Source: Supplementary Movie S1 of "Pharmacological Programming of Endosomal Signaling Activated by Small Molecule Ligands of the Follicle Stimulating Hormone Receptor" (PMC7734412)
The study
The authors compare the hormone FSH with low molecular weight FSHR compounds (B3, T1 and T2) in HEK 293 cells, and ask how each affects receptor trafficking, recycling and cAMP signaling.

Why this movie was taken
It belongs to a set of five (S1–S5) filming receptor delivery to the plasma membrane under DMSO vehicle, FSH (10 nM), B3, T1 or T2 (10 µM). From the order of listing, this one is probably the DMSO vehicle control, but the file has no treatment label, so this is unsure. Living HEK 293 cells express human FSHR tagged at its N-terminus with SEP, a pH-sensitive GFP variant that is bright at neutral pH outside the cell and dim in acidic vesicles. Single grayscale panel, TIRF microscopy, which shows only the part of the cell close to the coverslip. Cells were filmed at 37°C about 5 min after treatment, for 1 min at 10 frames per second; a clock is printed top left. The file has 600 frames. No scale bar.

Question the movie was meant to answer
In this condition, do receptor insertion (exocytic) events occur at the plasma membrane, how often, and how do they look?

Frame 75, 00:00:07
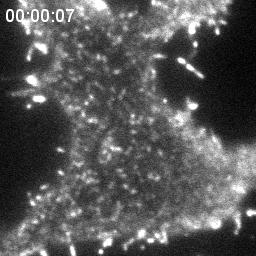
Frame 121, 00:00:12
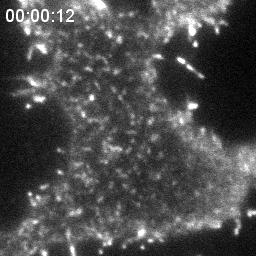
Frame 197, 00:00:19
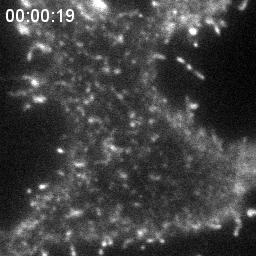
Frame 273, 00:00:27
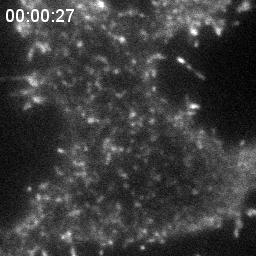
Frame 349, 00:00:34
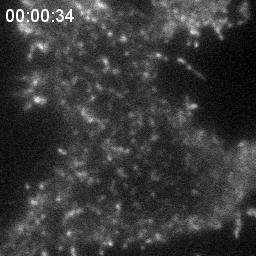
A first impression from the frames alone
One site brightens again and again in the same place through the minute. Seen: comparing the contact sheets, a compact strong spot lies at nearly the same position near 6, 11-13, 18, 37-40 and 56-59 s, weaker or drawn out into a line between. The notes describe these partly as an upper-waist spot and partly as a bead of the later line; they may be one site. Recurrence while the surrounding pool bleaches is not expected for a simple decaying cluster. Inference: it could be a hotspot of repeated partial fusion or pore opening, a receptor domain refilled by diffusion, or the point where a flexible fold repeatedly touches the glass. No halo is resolved, so fusion is not shown.

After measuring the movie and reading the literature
A lasting receptor spot flickers; bursts not shown
The spot that seemed to light up again and again is one receptor-rich spot that is visible almost all the time and brightens and dims modestly, partly with the focus of the whole image, and nothing measured shows receptors being delivered there repeatedly.

What could not be tested comes first. With a single SEP channel, no membrane dye, clathrin marker or pH-insensitive tag, the cause of the local flicker stays open. All claims here concern one site in one cell.

The first reader saw a compact spot at nearly the same place at five times and asked whether receptors are delivered there repeatedly. The place is right: the spot at about x=92, y=97 stays put, centroid SD about half a pixel, in a field drifting at most 0.3 px. The repetition is mostly not there. The kymograph is one nearly unbroken band; the spot is above half its mean brightness 99% of the time and falls below 0.6 only twice. It is the second brightest of 80 puncta and steadier than about 92% of bright ones. Corrected for what all puncta do, two of the five named bright states are below average, and three keep 10-27% excess, shared or exceeded by 15 to 26 of 80 puncta.

Part of the change belongs to the whole image. Near 39 s, 68 of 80 puncta brighten, median 1.55-fold, while the cell's median is unchanged; I infer a focus or angle change. A local part remains and goes against a purely shared cause: the site starts to rise at about 37 s, before that jump, and near 27 s it drops to 0.44 of its level, with its tail, while the standing spot stays bright.

Is it fusion? All three events boxed by the authors in this cell (Fig. 3A) rise by 13 to 18 noise units in two frames. The site's best, over the same search, is 6.1, within ordinary puncta (median 5.8, maximum 7.8 of 16). Its rises and falls are symmetric. But the test has a limit: artificial bursts of 110 grey levels added to the site's trace are found in 90% of trials, 60-level ones in 8%, and rises of 0.5-1 s in at most 11%. Large abrupt bursts are excluded; small or slow release is not. Spread is mixed in 3 of 8 rises.

The best reading, about 85%, is a lasting patch of receptor or membrane whose evanescent-field signal varies, under shared contrast change and sparse sampling. The nearest known case is clathrin plaques that fluctuate in place (PMC2731173); topography can also mimic clusters (PMC11217499). Consecutive release at one place is published for neurons (PMC4217495). Dip-and-return puncta appear in four of four other movies, with noise preventing comparison. The paper shows this cell but does not mark or discuss the site.

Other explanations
1. Repeated partial fusion or pore reopening (about 7%, almost all of it small or slow release). For: fixed place, return after dips, published kiss-and-run hotspots; the burst test is blind to it. Against: 0 boxes here against 3 elsewhere in this cell; no rise of boxed size; no fast-rise/slow-decay skew. Halo is mixed: the largest 8 rises lie mainly within 4.5 px, but in 3 of 8 some signal extends to 4.5-6 px, and one (frame 284) to 10 px; a tail and background change confound this.
2. Local height change or flexible fold (about 47%, part of the best explanation). For: drawn-out shape, spot and tail fading together. Against: weak spot-tail correlation; no membrane marker.
3. Long-lived clathrin/receptor patch with fluctuating content (about 38%, part of the best explanation). For: fixed, bright, minute-long; plaques fluctuate in place. Against: no clathrin channel; loss in about 0.5 s and return in about 1.5 s seem fast for coat assembly.
4. Shared contrast change and sampling alone (about 6%). For: 68 of 80 puncta jump at 39 s; r=0.53. Against: the local 27-s dip and the corrected excesses.
5. Different spots at different times (about 2%). Against: centroid and kymograph; an unresolved neighbour within about 2 px is not excluded.

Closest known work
Nearest: PMC2731173 (opened in passages): coated plaques on adherent surfaces stay in place for minutes with fluctuating intensity, and pits can form sequentially at hotspots. Same: fixed, long-lived, fluctuating puncta. Differs: clathrin/AP-2 label, other cells, longer time scale; that our site is a plaque is untested.
PMC4217495 (opened in passages): persistent SEP-receptor exocytosis with consecutive events at one place by kiss-and-run, in neurons >10 DIV. Same: SEP receptor, one site. Differs: release established there by kinetics and bafilomycin; not here.
PMC11217499 (opened in passages): basal topography can look like protein clusters in TIRF. Differs: single-molecule work, HT29 cells, DiI marker.
PMC5732320 (opened in passages): same group's SEP-LHR puffs, mean 1.46 s. Differs: transient events, not a standing spot.
Left as new: only that one such flickering punctum is seen with SEP-FSHR in one vehicle-treated HEK 293 cell, which is ordinary.

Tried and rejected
First burst detector: no dim-baseline rule; 300 hits in S1 (capped), including four at the site (34-45 against 78.9 at the boxed event), and a crash on dim movie 4. Its site hits go against my reading, but it over-counts, so it is not used either way. Second detector: capped at 200, over-counts, and excludes already-bright sites by design, so its 0 hits at the site are no evidence. Burst-size test checked by injection: good only for large abrupt bursts. Duplicate frames: none identical, odd/even differences equal; dark-area lag-1 correlation 0.10. Saturation heavy only at the start (16,472 px in frame 1, 1,514 at frame 51), so analysis starts at frame 60. Drift ≤0.3 px.

